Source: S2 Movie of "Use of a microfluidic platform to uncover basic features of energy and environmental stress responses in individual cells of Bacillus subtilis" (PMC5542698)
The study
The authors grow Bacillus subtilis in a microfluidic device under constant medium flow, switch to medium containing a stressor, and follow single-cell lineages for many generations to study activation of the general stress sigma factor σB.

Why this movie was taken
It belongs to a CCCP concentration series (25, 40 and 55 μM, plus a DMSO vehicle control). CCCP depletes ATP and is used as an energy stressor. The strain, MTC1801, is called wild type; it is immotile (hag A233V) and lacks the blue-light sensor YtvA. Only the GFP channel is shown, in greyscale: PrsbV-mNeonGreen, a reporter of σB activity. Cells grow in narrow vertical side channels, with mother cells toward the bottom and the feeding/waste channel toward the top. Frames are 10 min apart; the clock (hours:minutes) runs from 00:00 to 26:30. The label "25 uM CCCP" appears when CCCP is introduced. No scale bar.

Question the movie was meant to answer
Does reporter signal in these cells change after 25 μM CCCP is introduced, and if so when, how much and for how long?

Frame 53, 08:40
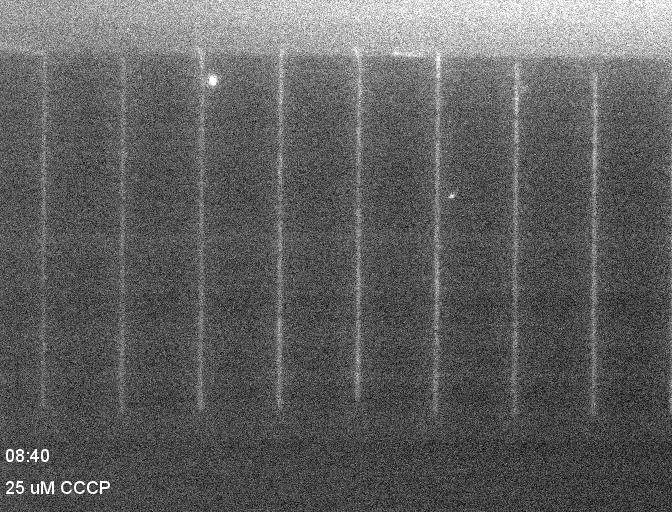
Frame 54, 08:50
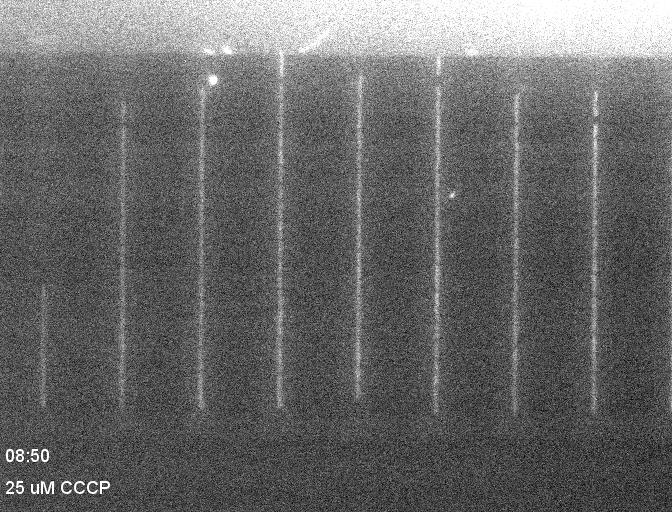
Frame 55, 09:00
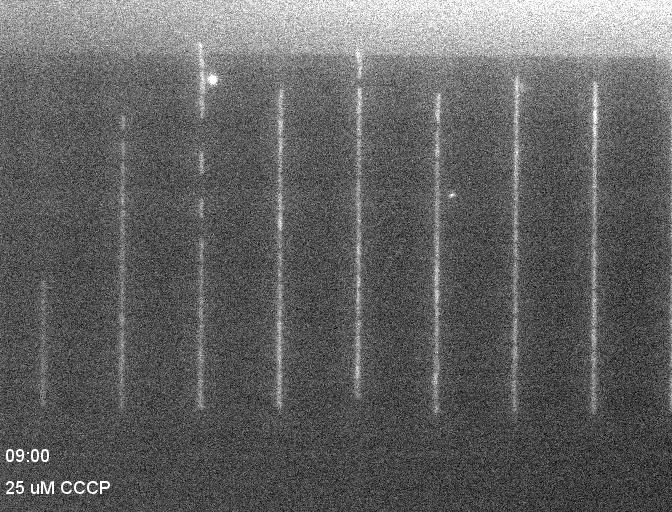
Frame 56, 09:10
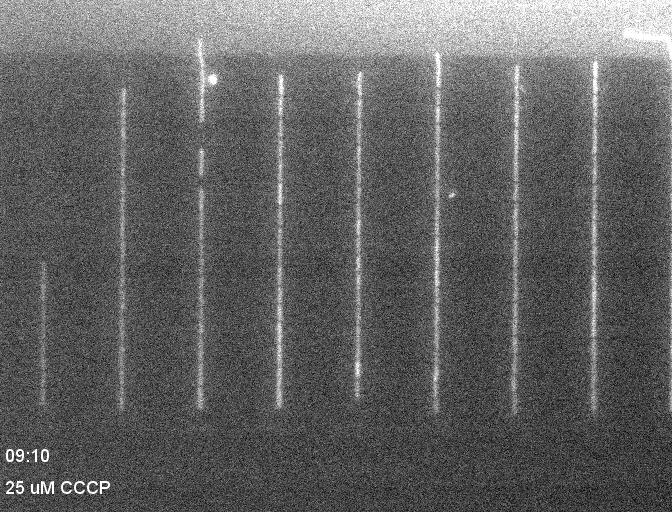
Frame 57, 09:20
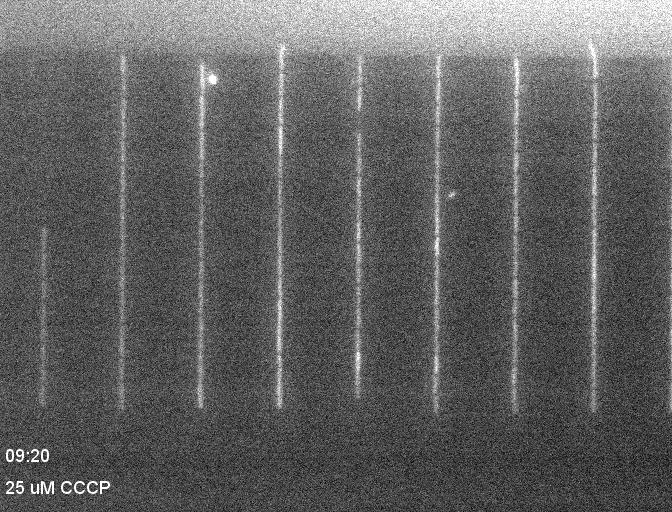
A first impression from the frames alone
The response may be triggered by a flow disturbance rather than by CCCP alone. The response starts about 90 min after the label, in the same 10-min interval in which the feeding channel glow spikes, loose cells appear outside the mouths and the first lineage loses roughly its outer two-thirds. Several other lineages lose outer cells too. A delayed arrival of CCCP after a blockage clears would produce this. So would a transient loss of flow, nutrients or oxygen, or a pressure shock, each capable of lowering energy without CCCP. The immediate return to fast growth fits a brief insult followed by restored flow at least as well as continuous uncoupling.

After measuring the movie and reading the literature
Late drug delivery likely explains the delayed response
In the 25 µM CCCP movie the bacteria respond about 90 minutes after the label, in the same 10 minutes as a disturbance in the feeding channel; the likeliest but untested reading is that the drug reached these cells late, not that the disturbance alone set off the stress response.

What cannot be settled comes first. No dye trace, pressure log or drug-free stop-and-restart exists in these data, so the cause of the late response is inferred from timing.

The coincidence is real, though it is one event in one movie. The CCCP label appears at 07:20, but the reporter stays flat until 08:40. Between frames 53 and 54 the feed brightens by 21.6 sd, one of eight lanes loses two-thirds of its cells and the reporter begins to rise. Feed deviations above 5 sd occur only in frames 53-55. A dust spot stays constant, so the lamp did not change. Eight of eight mother cells peak at frame 56; none peaks earlier, in frames 46-53.

Growth adds the useful detail. Cells elongate at 0.19-0.22 per 10 min up to frame 53, slow to 0.10, 0.05 and 0.14, then recover. Seven of eight lanes slow; the other gives no usable rate. So no prolonged starvation preceded the event.

Two of two other wild-type CCCP movies (40, 55 µM) pulse 30-40 min after the label with no preceding feed glow, and grow slower during onset than afterwards in eight of eight lanes each; their growth before arrival is too noisy for a firm before-after comparison. DMSO (weak) and ΔrsbP (very strong) had a feed glow without a comparable pulse. These controls are limited: the DMSO step was small, and ΔrsbP lacks the energy sensor.

The Methods give about 50 min transit after a manual clamp switch. Fig 2C and S2 Fig plot the average 25 µM main peak about 50 min behind 40/55 µM, with a small peak near the usual time. This cuts both ways. Late delivery fits the main peak. But the early peak, absent from our eight mother cells, means some other lineages responded on time, so delivery must have been uneven or in two steps. The shared late timing also suits a channel-wide flow upset.

I accept late arrival of CCCP as likeliest (about 65%). A flow insult without drug stays possible (about 15%), as does a combination (10%). The late peak in S2 should not be read as a dose-dependent lag, and fast regrowth is no evidence for a non-drug insult, since growth also resumes at 40 and 55 µM. The same lab later wrote that it repeated runs when clogs or flow stoppage might have made reporter activity spurious, so the concern is known; only its link to this movie is new. A weaker lead is that the two later 55 µM pulses also come with growth stalls in 7 of 8 lanes, cause untested.

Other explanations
(a) Transient flow/nutrient/oxygen loss or pressure shock causing the pulse without CCCP: about 15%. For: exact coincidence (1 of 1); channel-wide timing in Fig 2C; the same lab names medium-flow stoppage as a source of spurious reporter activity. Against: 2 of 2 other wild-type CCCP movies pulse with no prior feed glow; growth normal up to 08:40. Not excluded: the DMSO feed step was small, and ΔrsbP lacks the energy sensor, so its strong glow cannot test this. (b) CCCP plus disturbance together: about 10%; inseparable here. (c) CCCP on time but slow at the lower dose, feed event coincidental: about 8%. For: lower dose; early small peak elsewhere. Against: growth unchanged for 80 min, then an abrupt stall. (d) Lamp or display artefact: about 2%. Against: dust spot constant, reporter keeps rising after the glow has mostly gone, growth slows.

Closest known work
Nearest opened: PMC9765535 (passages) - same lab and clamp/pump switching, about 50 min transit; it repeated experiments when reporter activity was suspected spurious 'due to cell clogs or medium-flow stoppage'. Same: the general concern. Different: it does not examine this movie. PMC5542698 (source, opened): plots the late 25 µM peak, no discussion found. Left as new: only the link, in this movie, of the late pulse to a feed event and a growth stall. PMC10900884 (opened, passages): same plumbing, no flow problem found. PMC10431680 (opened, passages): models single versus repeated σB pulses; no delivery artefact in passages read. PMC5938360: abstract opening only.

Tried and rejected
First dust-spot photometry failed (it locked on to the lane); redone with a fixed window. Growth is not measurable in DMSO or ΔrsbP, nor reliably before arrival at 40/55 µM (r near or below null; 40 µM slower-than-before only 5 of 8 lanes, 55 µM 6 of 8), so a stall in DMSO or ΔrsbP cannot be ruled out. The 55 µM 47>48 value (r 0.14) and the borderline 40 µM 48>49 value (r 0.23) are not relied on. Automatic S2 onset 'frame 46' is drift. ΔrsbP lane signal rises from about 16 to 24 at frame 51 in its fixed-window trace, the frame of its very bright feed; likely scatter, not proven. DMSO average has a small bump after the switch in Fig 2C/S2A. S2 reporter drifts up before the switch (17 to 35) and falls below that afterwards, a possible sign of poor exchange, but early growth estimates are weak.

